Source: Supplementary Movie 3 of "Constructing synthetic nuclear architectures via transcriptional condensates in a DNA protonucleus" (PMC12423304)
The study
The authors build cell-free, micron-sized "protonuclei" (PN) from long single-stranded DNA polymers, with an adenine-rich core and a thin thymine-rich shell. Templates inside the core are transcribed by T7 RNA polymerase into KL1, a three-armed RNA nanostar with kissing loops that can form condensates. They ask what controls where and how the RNA condenses in a DNA-crowded space.

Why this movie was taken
It tests interactions between the RNA and the DNA matrix. PN already containing KL1 condensates receive o*-Atto647, a short DNA strand complementary to the "o" barcode of the main core polymer, poly(A20-o)n; the matching figure uses 300% o*, apparently at 30 mM Mg2+. No living cells are present. After a title slide with a drawing, confocal images show three panels: merge (left), o*-Atto647 (magenta, middle) and KL1-Atto488 RNA (green, right). Whether the shell also carries a magenta label here is not stated. The printed clock reads 60:00 in the last frame, taken as minutes:seconds after addition. Scale bar 5 µm.

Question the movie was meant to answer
After o* is added, how do the distributions of o* and of KL1 RNA in and around the PN change over time, if at all?

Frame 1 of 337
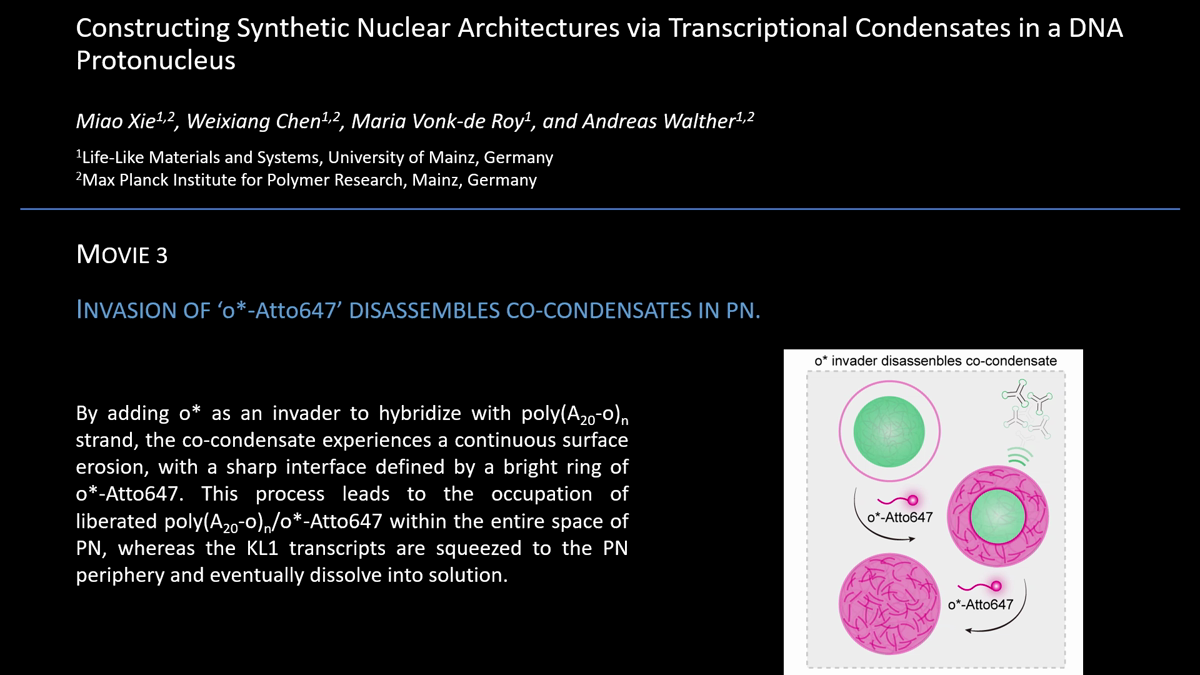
The protonucleus is a cell-free, micron-sized compartment with a core of long single-stranded poly(A20-o)n DNA inside a thin thymine-rich shell. T7 RNA polymerase reads templates in the core and makes KL1, a three-armed RNA whose kissing loops pair with those of its neighbours, so each molecule can join a network. High Mg2+ favours this by screening the phosphate charges and stabilising the loop contacts. Because the RNA forms among crowded DNA strands, it may condense together with the matrix instead of separating from it.

The experiment tests that association. The o* strand should pair with the o barcodes, turning flexible single-stranded segments into stiffer, more charged duplex. If KL1 and the polymer hold each other in a shared condensate, this should loosen the DNA and release RNA; if they merely share space, o* could label the core and leave KL1 in place.

No protonucleus has been imaged yet: this is a title slide. Its drawing gives the authors' starting state, a compact RNA–DNA co-condensate separated from the shell by a gap, and their interpretation, erosion from the surface inward, with DNA refilling the compartment and KL1 escaping. The coming frames must show whether the distributions of o* and KL1 support that.

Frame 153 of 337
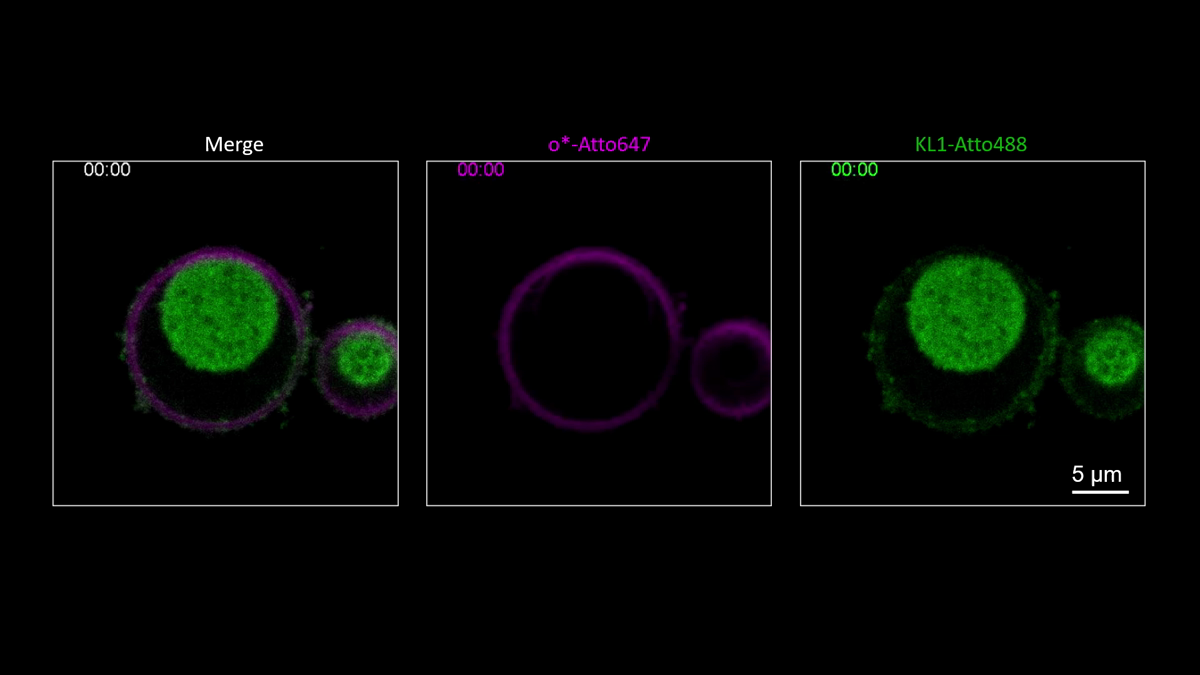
At 00:00 the protonucleus holds most of its KL1 in one compact condensate, about 10 µm across inside a shell of about 16 µm. The round, sharp edge suggests interfacial tension, while small KL1-poor pockets, also present in the smaller neighbour, suggest that trapped solvent or DNA-rich domains have not fully relaxed out of a viscous kissing-loop network. Unlike the centred drawing, the condensate sits off-centre near one side of the shell, so it is probably not tethered centrally. The authors' companion movie describes such co-condensates as settling to the bottom of the protonucleus, so this optical section may also miss the protonucleus's widest plane.

The lumen around the condensate looks almost free of KL1, although a weak diffuse signal could be lost in the dark end of the display. If poly(A20-o)n condensed with the RNA, it should be depleted there too, but the polymer is not directly labelled. Weaker KL1 signal and small clumps line the shell, so some RNA already sits at the periphery before any release is seen.

The Atto647-channel signal is confined to the shell and absent from the large condensate. The ring may be a shell label or early o* bound there, so core hybridisation is not yet evident.

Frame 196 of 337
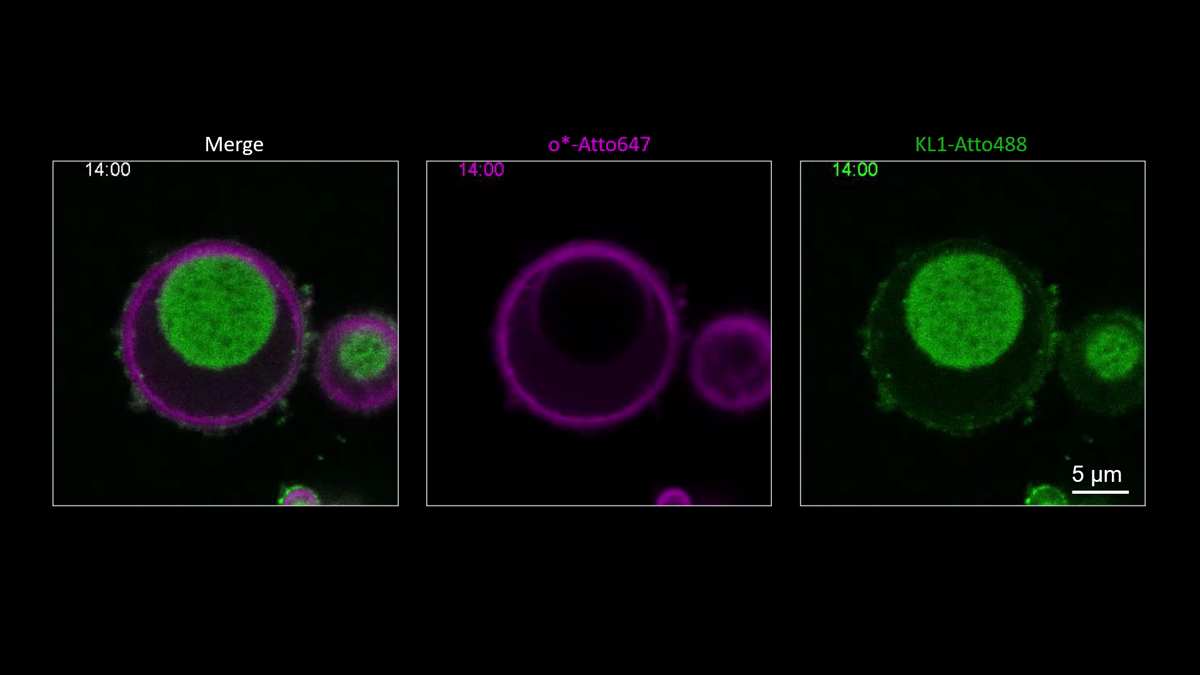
The o* strand is now entering the protonuclei, but the large KL1 condensate still resists it. Atto647 signal at the shell roughly doubles, so at least part of that ring is o* rather than a fixed label. The lumen carries a trace of o* before 08:30 and then brightens almost evenly through 14:00. Its sudden jump at 08:30 is a video-compression step, since the KL1 background steps up at the same moment, so the start of entry cannot be dated. Binding sites at the periphery probably capture much of the incoming o* first. Because the lumen exceeds the dark bath, the strand is probably bound there to poly(A20-o)n, either sparse chains already present or chains loosened from the condensate.

The large condensate remains an o*-poor hole of unchanged size, about 10 µm, with its KL1-poor pockets still present. Its dense network probably limits entry or hides the barcodes, and nothing yet shows the RNA loosening.

The smaller neighbour also fills with o*, which appears in patches over its centre at 14:00. Its KL1 does not dim overall, and its edge only softens for a few minutes around 13:00 to 14:00, which fits a change of focus or orientation better than penetration of its condensate. Both compartments therefore still hold intact RNA condensates in o*-containing lumens.

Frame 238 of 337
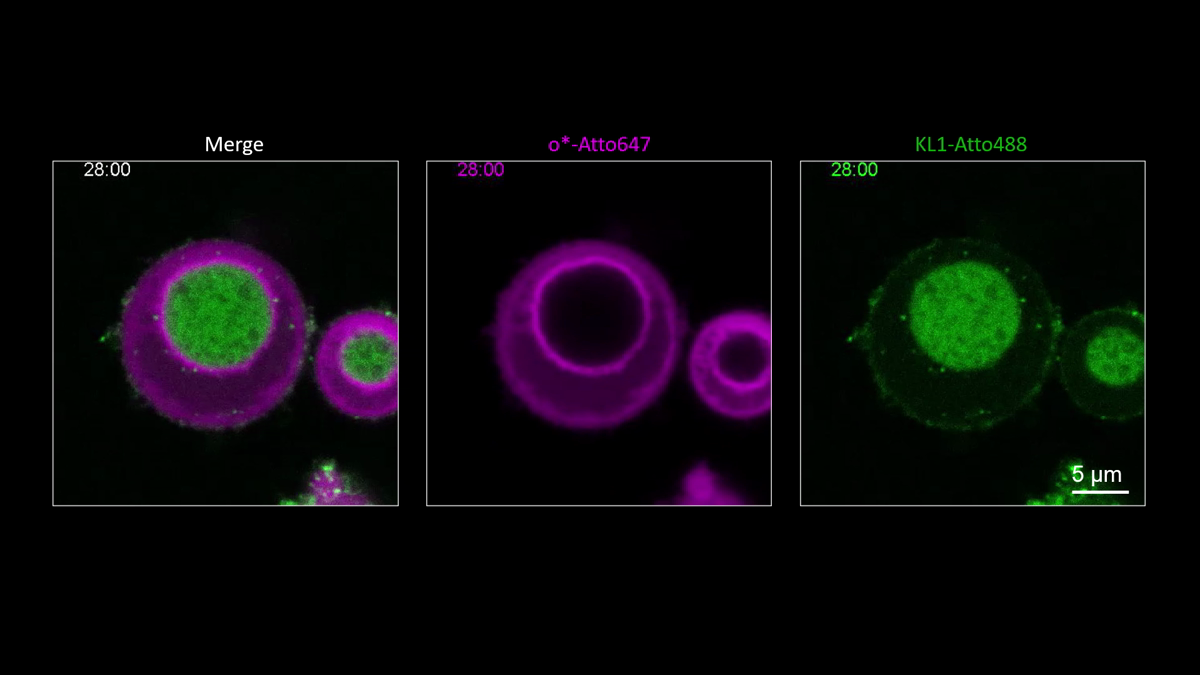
The o* strand has reached the large condensate and is binding its surface, which is probably where poly(A20-o)n exposes its barcodes. A faint o* rim at about 18:30 becomes continuous by 21:00 and outshines most of the shell by 28:00, while the interior stays dark. Such a narrow front suggests capture faster than inward diffusion, or a network too dense to enter.

The condensate has begun to shrink, from roughly 10.3 to 9.8 µm across, and withdraws slightly from the shell. The surrounding o* signal strengthens, most where the gap is narrow, consistent with hybridised DNA swelling off the surface. This favours erosion over mere surface adsorption, though a focal change could add to the size difference. KL1 does not build up evenly in the lumen; small puncta appear there, perhaps released RNA re-condensing.

The smaller neighbour shows the same arrangement, a KL1-rich, o*-poor core inside an o* rim, so both condensates are being attacked from the surface.

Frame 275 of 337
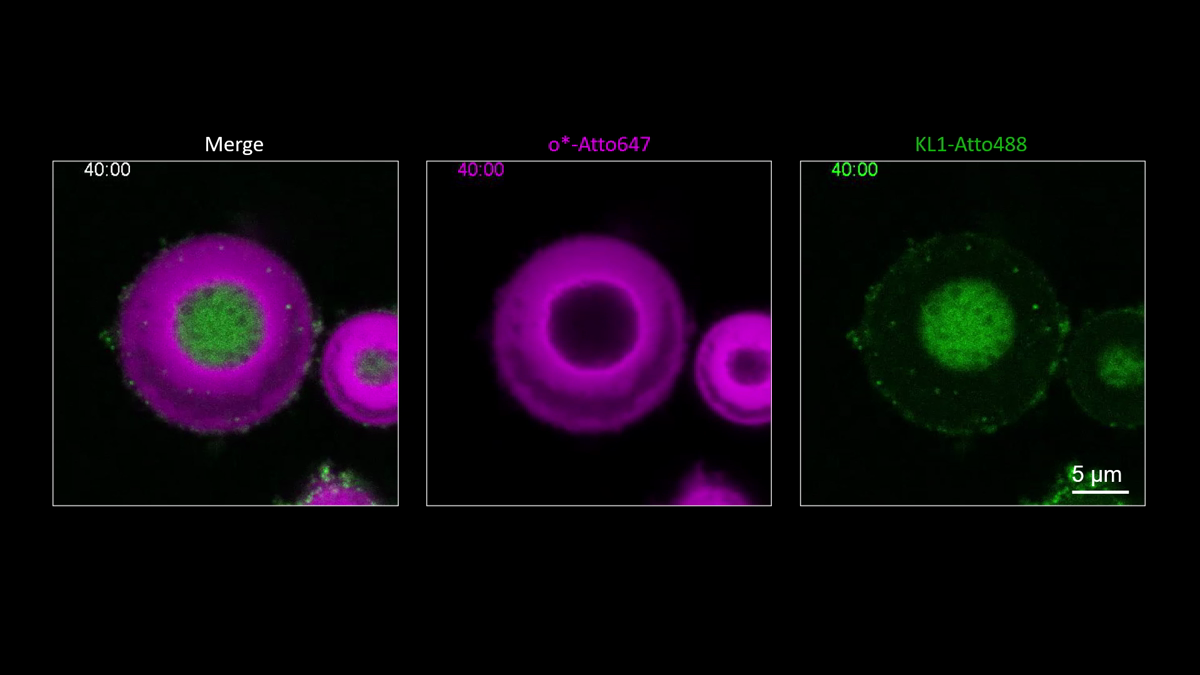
The condensate is now being dismantled from its surface inward as o* probably strips poly(A20-o)n out of it. It loses little until about 36:00, then shrinks faster, from roughly 9.5 to 8.0 µm across by 40:00. Over the same minutes its KL1 edge blurs from about 1.5 to 2.5 µm wide and some o* signal appears over the core, so the optical section may be nearing the condensate's cap, exaggerating the loss. Loosening of the outer network is the other possibility.

The o* signal outside the core thickens from a narrow rim into a broad halo that keeps its own outer boundary, leaving a dimmer crescent on the far side. The freed, hybridised DNA therefore probably stays entangled as a swelling gel. It fills the narrow gap first, where it probably pushes the core off the shell toward the centre, and the whole protonucleus widens slightly, to about 17 µm.

Diffuse KL1 in the halo does not rise while the core shrinks, and only puncta are seen there, so released RNA probably disperses and leaks out. The core remains far poorer in o* than its rim, which argues against uniform bulk penetration. The smaller neighbour is further along, with a small, dim KL1 remnant, though its brightness fluctuates with focus.

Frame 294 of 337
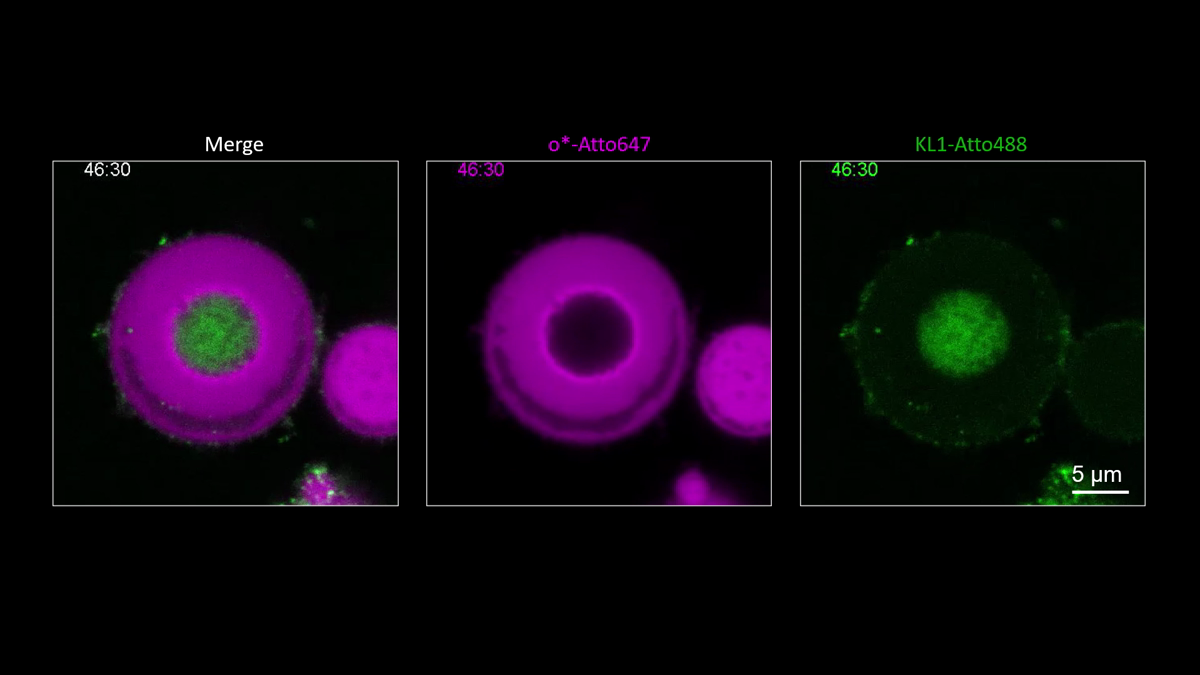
The smaller protonucleus has apparently lost its KL1 condensate. Its remnant fades and narrows through 43:30, is barely detectable at 44:30 and is gone from the imaged plane by 45:30, as o* fills the centre except for small pockets. The released KL1 gathers nowhere visible and the diffuse signal left inside does not rise, so it probably escapes. The remnant could have left the focal plane, but the protonucleus keeps its cross-section of about 10 µm.

The large condensate erodes more slowly, from about 8.0 to 7.4 µm, still strongly excluding o* behind a bright rim. Meanwhile its surrounding o*-bound DNA expands and evens out, compressing the dim crescent into a thin band along the shell. The whole protonucleus reaches about 18 µm, probably because the charged, duplex-rich gel swells osmotically and stretches the shell. A plane nearer the equator could add to this widening. Fewer KL1 puncta remain in the gel, again favouring dispersal over accumulation.

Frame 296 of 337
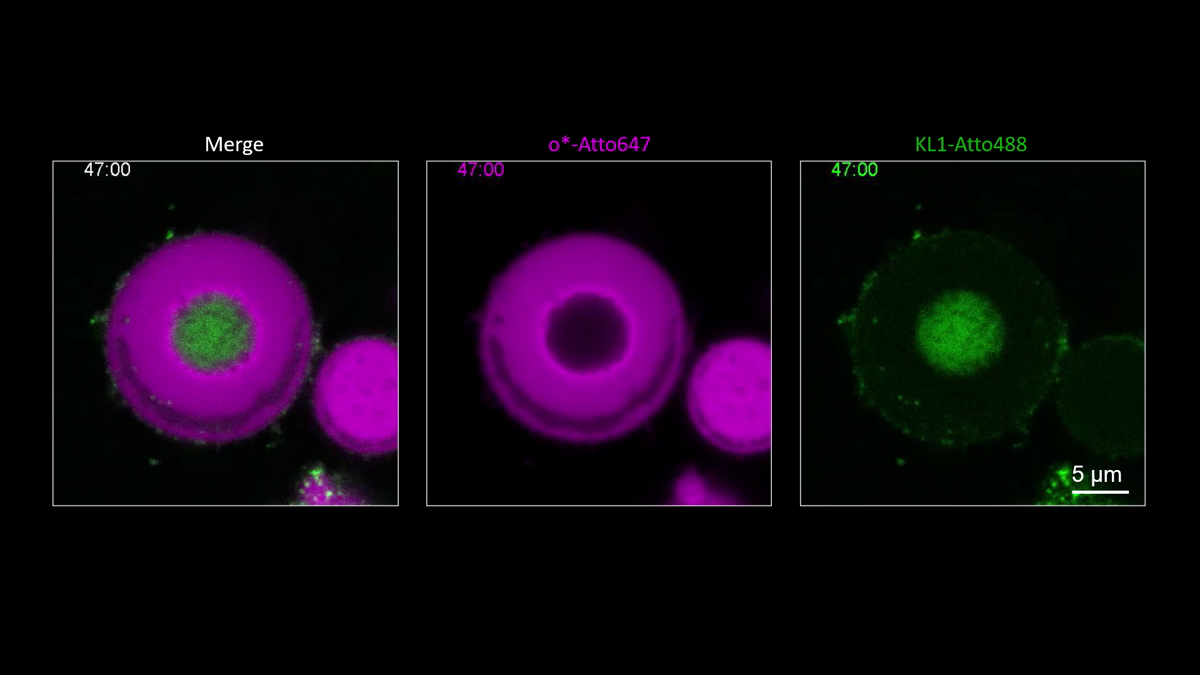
The large condensate loses only a little over these 30 seconds. Its KL1-rich core narrows from about 7.4 to 7.1 µm across, a difference too small to separate from focal variation by itself. It still excludes o* behind a bright, slightly scalloped rim. That uneven rim suggests erosion proceeds patch by patch, probably where barcodes are most exposed or RNA contacts weakest. The dim band along the shell persists, so the swollen DNA gel has not yet filled the lumen.

The clearest change is in the smaller protonucleus, which jumps about 1.4 µm along its larger neighbour while that neighbour stays put, so it is not firmly anchored. Its size is nearly unchanged at about 10 µm, and no KL1 core reappears in its new position. This modestly supports real loss of its condensate. Its small o*-poor pockets remain without matching KL1 signal, so they are more likely solvent-filled voids in the DNA gel than surviving RNA condensates.

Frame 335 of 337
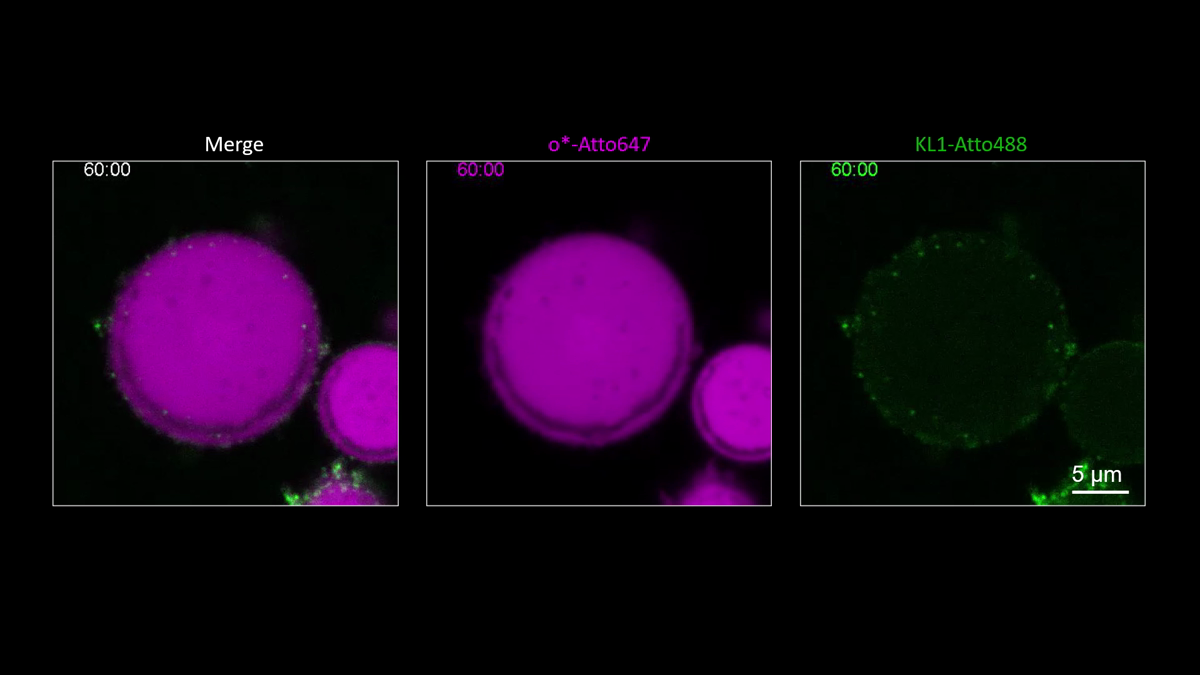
The large condensate now dissolves completely, leaving o*-bound DNA throughout most of the protonucleus. Its loss is uneven. The KL1 core shrinks quickly from about 7 to 5 µm across by 51:00, hardly narrows until 55:30 (about 4.5 µm), then collapses to a faint remnant of 2 to 3 µm at 58:00 and nothing visible from 59:00. Its KL1 signal, steady until about 47:00, falls as the core narrows, so the network may be thinning. Passage of a small remnant out of the optical section could also produce the dimming and the rapid end.

The front turns ragged around 48:00 to 51:00, with notches and small o*-poor pockets beside it. Similar pockets remain in the gel without matching KL1, probably as solvent-filled voids. The o* centre ends slightly brighter, perhaps because the last-freed DNA has not fully swollen. The whole protonucleus widens further, to between 18.5 and 19 µm.

KL1 remains as puncta near the shell, in outside clumps, and as a weak diffuse signal inside both protonuclei that exceeds the bath. That diffuse signal did not rise as the core vanished, although spreading all its RNA through the compartment should have raised it clearly. The released RNA therefore probably escaped; lasting bright clumps argue against bleaching. Together, this supports a shared RNA–DNA condensate disrupted by hybridisation, although no non-complementary control is shown. The thin dim band at the shell shows that refilling is incomplete.

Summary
The protonucleus starts with KL1 RNA in a compact condensate about 10 µm across, beside a KL1-poor lumen. The kissing-loop network probably also holds the core polymer, poly(A20-o)n. The o* strand, which pairs with that polymer's barcode, accumulates at the shell and weakly in the lumen during the first 14 minutes, while the condensate excludes it and keeps its size. When lumen entry begins cannot be dated, because a compression step at 08:30 hides weaker signal before it. From 18:30 to 21:00, o* forms a rim on the condensate. Erosion then moves inward behind this front, slowly until about 36:00 and unevenly afterwards, leaving a core of about 8 µm at 40:00, 7.4 µm at 46:30, 5 µm at 51:00 and 4.5 µm at 55:30, and nothing visible from 59:00. The smaller neighbour loses its KL1 core by about 45:30. Freed o*-bound DNA probably swells as an entangled, charged gel, filling most of the lumen as the protonucleus widens from about 16 to between 18.5 and 19 µm, though a shift in focal plane could contribute. KL1 collects nowhere in bulk; puncta near the shell, outside clumps and a weak, unchanging diffuse signal remain.

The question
The movie answers the distribution question clearly. The o* signal spreads from the shell and lumen (frame 196, 14:00) to a bright condensate rim and halo (frames 275 and 294), then occupies nearly the whole interior (frame 335). KL1 stays in a shrinking, o*-poor core that finally disappears. The movie only partly answers why. The match between front and loss supports a shared RNA–DNA condensate opened by hybridisation, but the polymer has no independent label and no non-complementary strand is shown. In a related DNA nanostar system, invading strands dissolve condensates only when a toehold lets them bind, which shows that sequence-specific hybridisation can do this (PMC10907372). The title slide says KL1 is squeezed to the periphery before dissolving; peripheral puncta are present from early on, but KL1 at the shell does not build up as the core shrinks. Escape is inferred from the diffuse interior signal staying flat, when retention of all the core's RNA should roughly have doubled it if the display is linear.

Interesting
First, the front does not move at one speed. The core narrows quickly at 36:00 to 40:00, 47:00 to 51:00 and after 55:30, and slowly between. The network may give way in steps, with weaker zones or a falling polymer content. Confidence is low, because settling or focal shifts in a single plane could produce steps, and small remnants leave the section abruptly. Z-stacks across core sizes and o* doses would test it.

Second, a thin dim band still separates the swollen gel from the shell at 60:00. The gel may keep a cohesive boundary while swelling pressure stretches the shell. The band is certain, the mechanism is not. An independent polymer label, photobleaching of the gel, and varied salt or shell crosslinking would test this.

Third, KL1 puncta near the shell and outside clumps outlast the main condensate. They may be RNA-rich assemblies that do not depend on poly(A20-o)n, and so are insensitive to o*, although outside clumps also carry Atto647 signal. Confidence is moderate for persistence and low for composition. Labelling the polymer, then adding RNase or a kissing-loop blocker, would distinguish RNA-held from DNA-held clumps.

